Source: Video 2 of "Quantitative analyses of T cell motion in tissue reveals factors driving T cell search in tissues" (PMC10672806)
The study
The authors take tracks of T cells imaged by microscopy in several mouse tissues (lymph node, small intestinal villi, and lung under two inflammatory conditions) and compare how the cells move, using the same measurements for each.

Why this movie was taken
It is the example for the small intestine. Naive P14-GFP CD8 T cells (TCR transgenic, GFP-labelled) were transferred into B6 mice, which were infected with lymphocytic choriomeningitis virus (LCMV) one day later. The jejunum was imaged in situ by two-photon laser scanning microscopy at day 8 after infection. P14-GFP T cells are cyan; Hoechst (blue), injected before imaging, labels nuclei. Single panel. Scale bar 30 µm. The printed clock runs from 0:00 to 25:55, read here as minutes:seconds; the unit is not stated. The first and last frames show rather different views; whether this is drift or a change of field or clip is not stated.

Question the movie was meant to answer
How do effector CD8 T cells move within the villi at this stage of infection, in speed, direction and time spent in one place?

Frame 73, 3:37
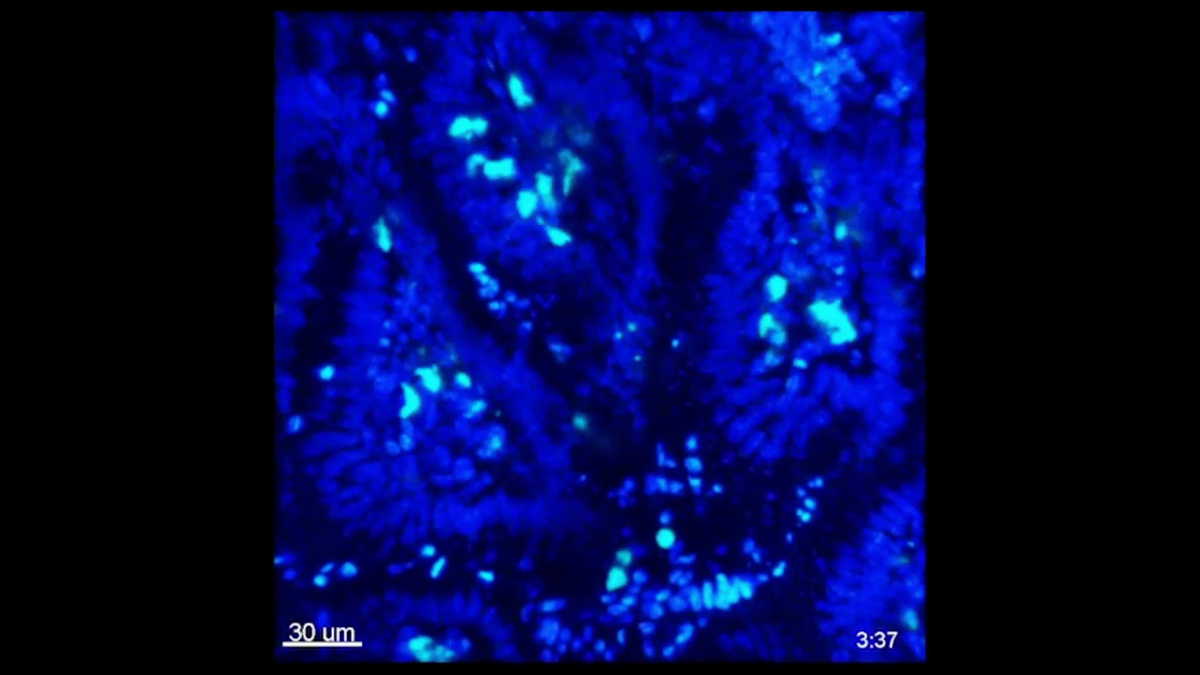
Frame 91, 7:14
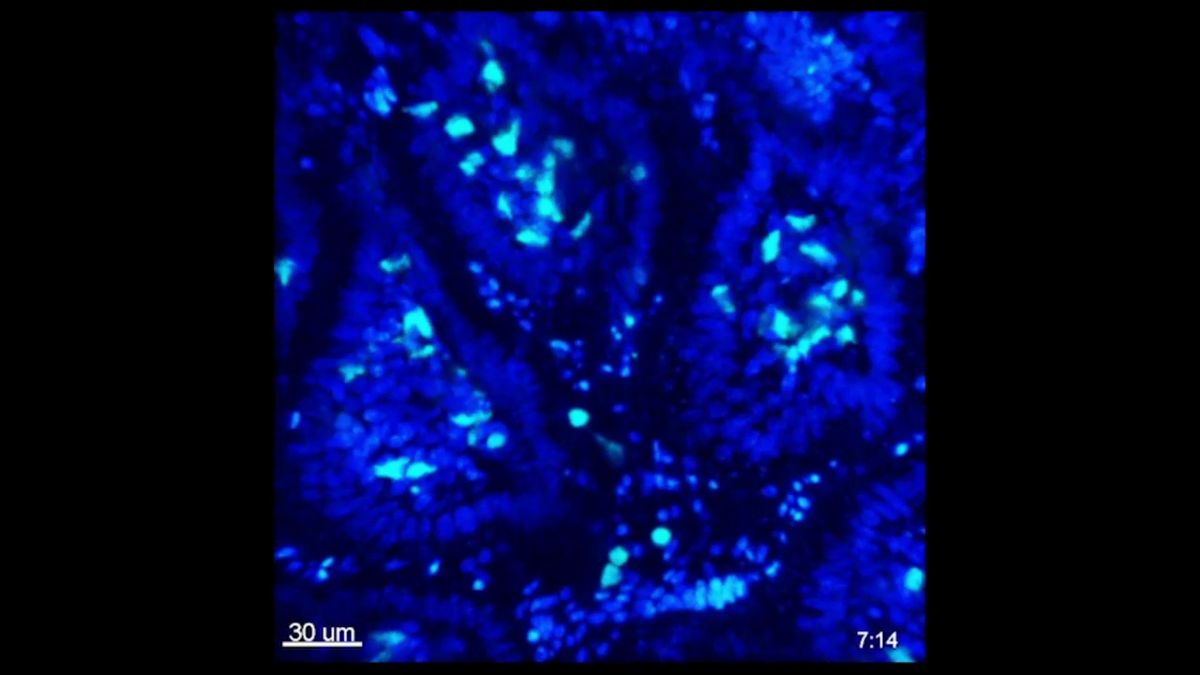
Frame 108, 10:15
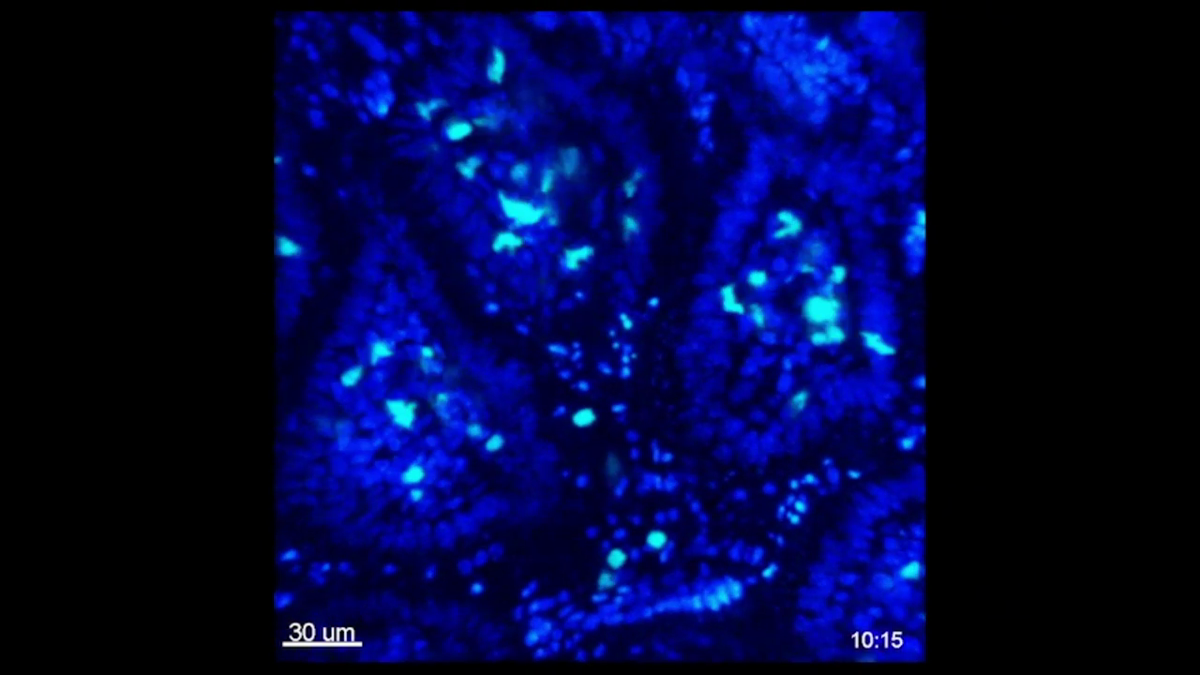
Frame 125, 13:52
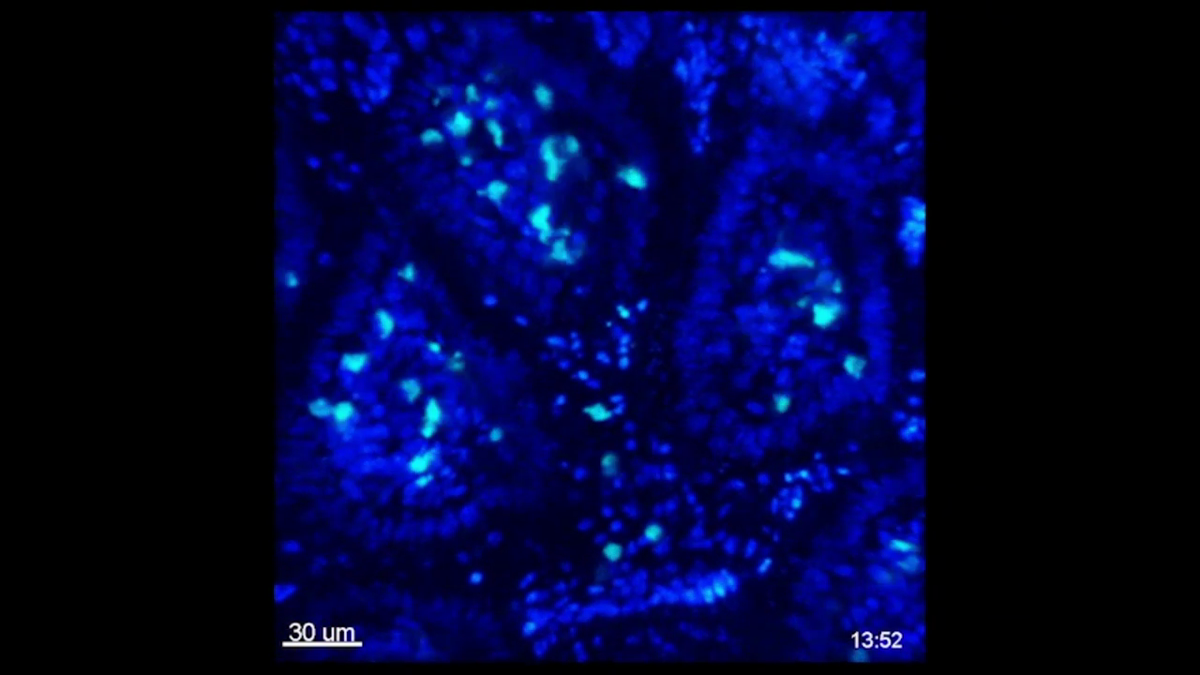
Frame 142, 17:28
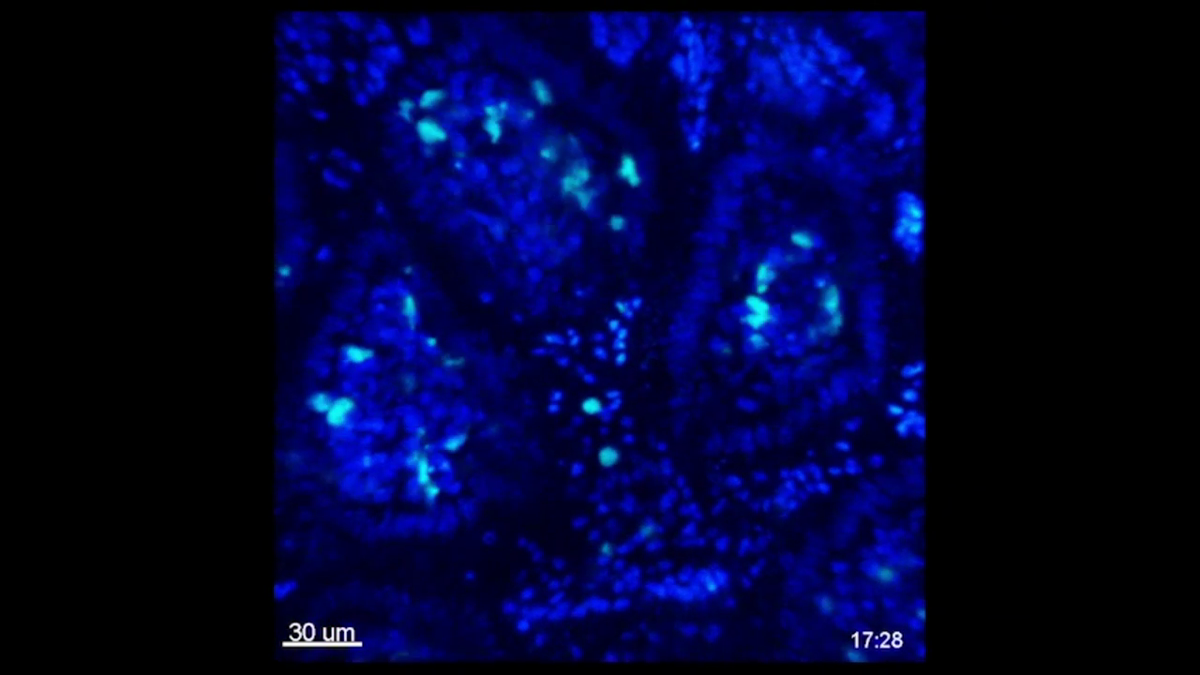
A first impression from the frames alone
Apparently one P14 cell makes a full excursion from core to tip epithelium and returns along nearly the same path. The notes describe two parts, a cell leaving the core and dimming (note 3) and a cell probing the tip (note 4). In the contact sheet they join. A wedge-shaped cell at the core edge near 7:50-8:26 moves out by 9:39, is dim but visible at 10:15, brightens at 10:51, looks branched at 11:27 and lies as a spindle along the apical-basal axis at 12:39. It is back toward the core by 13:15-13:52 and gone at 14:28. The outward leg is roughly 30 µm in about 4 min and the return about 15 µm in just over 1 min. Inference: the cell may probe several directions at the turning point and return through a path it has already opened. Rapid movement of intraepithelial lymphocytes between enterocytes is known from other work. Caveat: tip nuclei change from long palisades to rounded profiles over this period, so the epithelium may be cut more tangentially.

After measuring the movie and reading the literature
A killer T cell dips into gut lining
In a mouse gut filmed during a virus infection, one virus-specific T cell left the core of a villus, moved among the nuclei of the lining to their outer edge, paused briefly and came about half-way back along almost the same line before it was lost from view.

What could not be shown comes first. There is no label for the basement membrane or cell borders, the section thickness is unknown, and the last part of the return is not visible. A full core-to-core trip was seen in 0 of 2 tracked cells; both were picked by eye, so no frequency follows.

What is seen is one effector CD8 cell in the right villus. It leaves the core cluster at about 9:02-9:39 and advances 6-8 µm per 36 s time point (each is held for three video frames). It is smaller and dimmer at 10:15 but still bright and alone on its line, so the two parts are one cell. It has two arms at 11:27 and at 12:03-12:39 is a spindle across the tip nuclear band, with lumen just beyond. It then retreats 13.6 µm, after 31 µm outward, and is lost. Speed is 9-13 µm/min both ways, and the return lies within 3 µm of the way out. Speeds like this are within the paper's day-8 range. Local tissue shifts are 2 µm or less per step.

Some measurements go against entry and return. Hoechst around the cell falls instead of rising as it moves tipward and does not recover; cell B behaves alike, so this test does not discriminate. The match of tip nuclei decays to 0.73 over the outward leg, so the section changes slowly. Haze near the core after the cell vanishes is no brighter than before the visit. I put movement within the epithelium at about 75% and leave about 17% for a cell under the basement membrane in a tangential cut.

A second cell enters the side wall and backs to its base by a different line, 6-14 µm away. It is next found in the corner nuclear band after a 10 µm jump, so it may never have left the epithelium. Reversal is therefore 2 of 2 and retracing 1 of 2. An opened channel and probing at the turn are untested, and the cause of turning is unknown.

The source paper pools villus tracks. Ten figure panels opened do not show this event. It says villi lack the reversing seen in lung, though its curve has a small tail above 140 degrees, which allows single events. Thompson 2019 could not be opened. Back-and-forth movement between enterocytes is already known for γδ intraepithelial lymphocytes and is raised by infection. One effector CD8 example starting at the core edge is what remains. A 3D count with labelled laminin and E-cadherin would decide it.

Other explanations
1. Two cells joined at 10:15 (about 5%): against, the object is visible there, steps and direction are smooth, no second object nearby. 2. Cell A stayed under the basement membrane, with nuclei around it from a tangential cut (about 17%): for, rounded tip nuclei, slow change of section (tip match 0.73 over f100-118) and a ring-Hoechst test that fails to show entry; against, A reaches the luminal edge of the band, and the match falls steadily with time gap and gives no sign of the section reversing when the cell does (inference). 3. Tissue drift in xy (below 2%): local shifts 2 µm or less per step. Sub-question: A stopped or left focus in the basal epithelium rather than regaining the core: about 40%; the data cannot decide.

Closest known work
Nearest opened: PMC12758196 (passages), a review: γδ IELs move along the basement membrane and in and out of the lateral intercellular space, dwell time set by CD103/E-cadherin. Same: in-and-out movement between enterocytes. Differs: resident γδ IELs, not effector CD8 cells near the core. PMC8941121 (passages): describes IEL "flossing" as transient back-and-forth movement from the basal surface into the lateral space, heightened by Toxoplasma or Salmonella; own data porcine. Same: back-and-forth, infection. Differs: species, cell type, starting place. PMC10189005 (passages): γδ IELs migratory and contacting both layers; a Myo1f study. Not opened: PMC6774194 (not available); Edelblum 2012/2015, Hoytema van Konijnenburg 2017, Thompson 2019. Left as new: one example in a day-8 LCMV-specific effector CD8 cell, starting at the core edge; even this could be in Thompson 2019.

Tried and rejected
Xy drift as cause: rejected. Faster return: rejected. Retracing as a rule: 1 of 2. Cell B as a core round trip: withdrawn after a check. Ring-Hoechst as a test of epithelial position: it ran against or failed to discriminate. The "wrong box" line in a check reused the same box and is not a control; the mirrored image (0.04) is. Two-armed turn: one time point, before the furthest point. Left-villus sequence f148-181: not counted, two possible cells. Upper-villus cell: by eye only, not counted. Merged areas at f94-100 not used. Core exchange as a population claim: dropped, no systematic count was made.

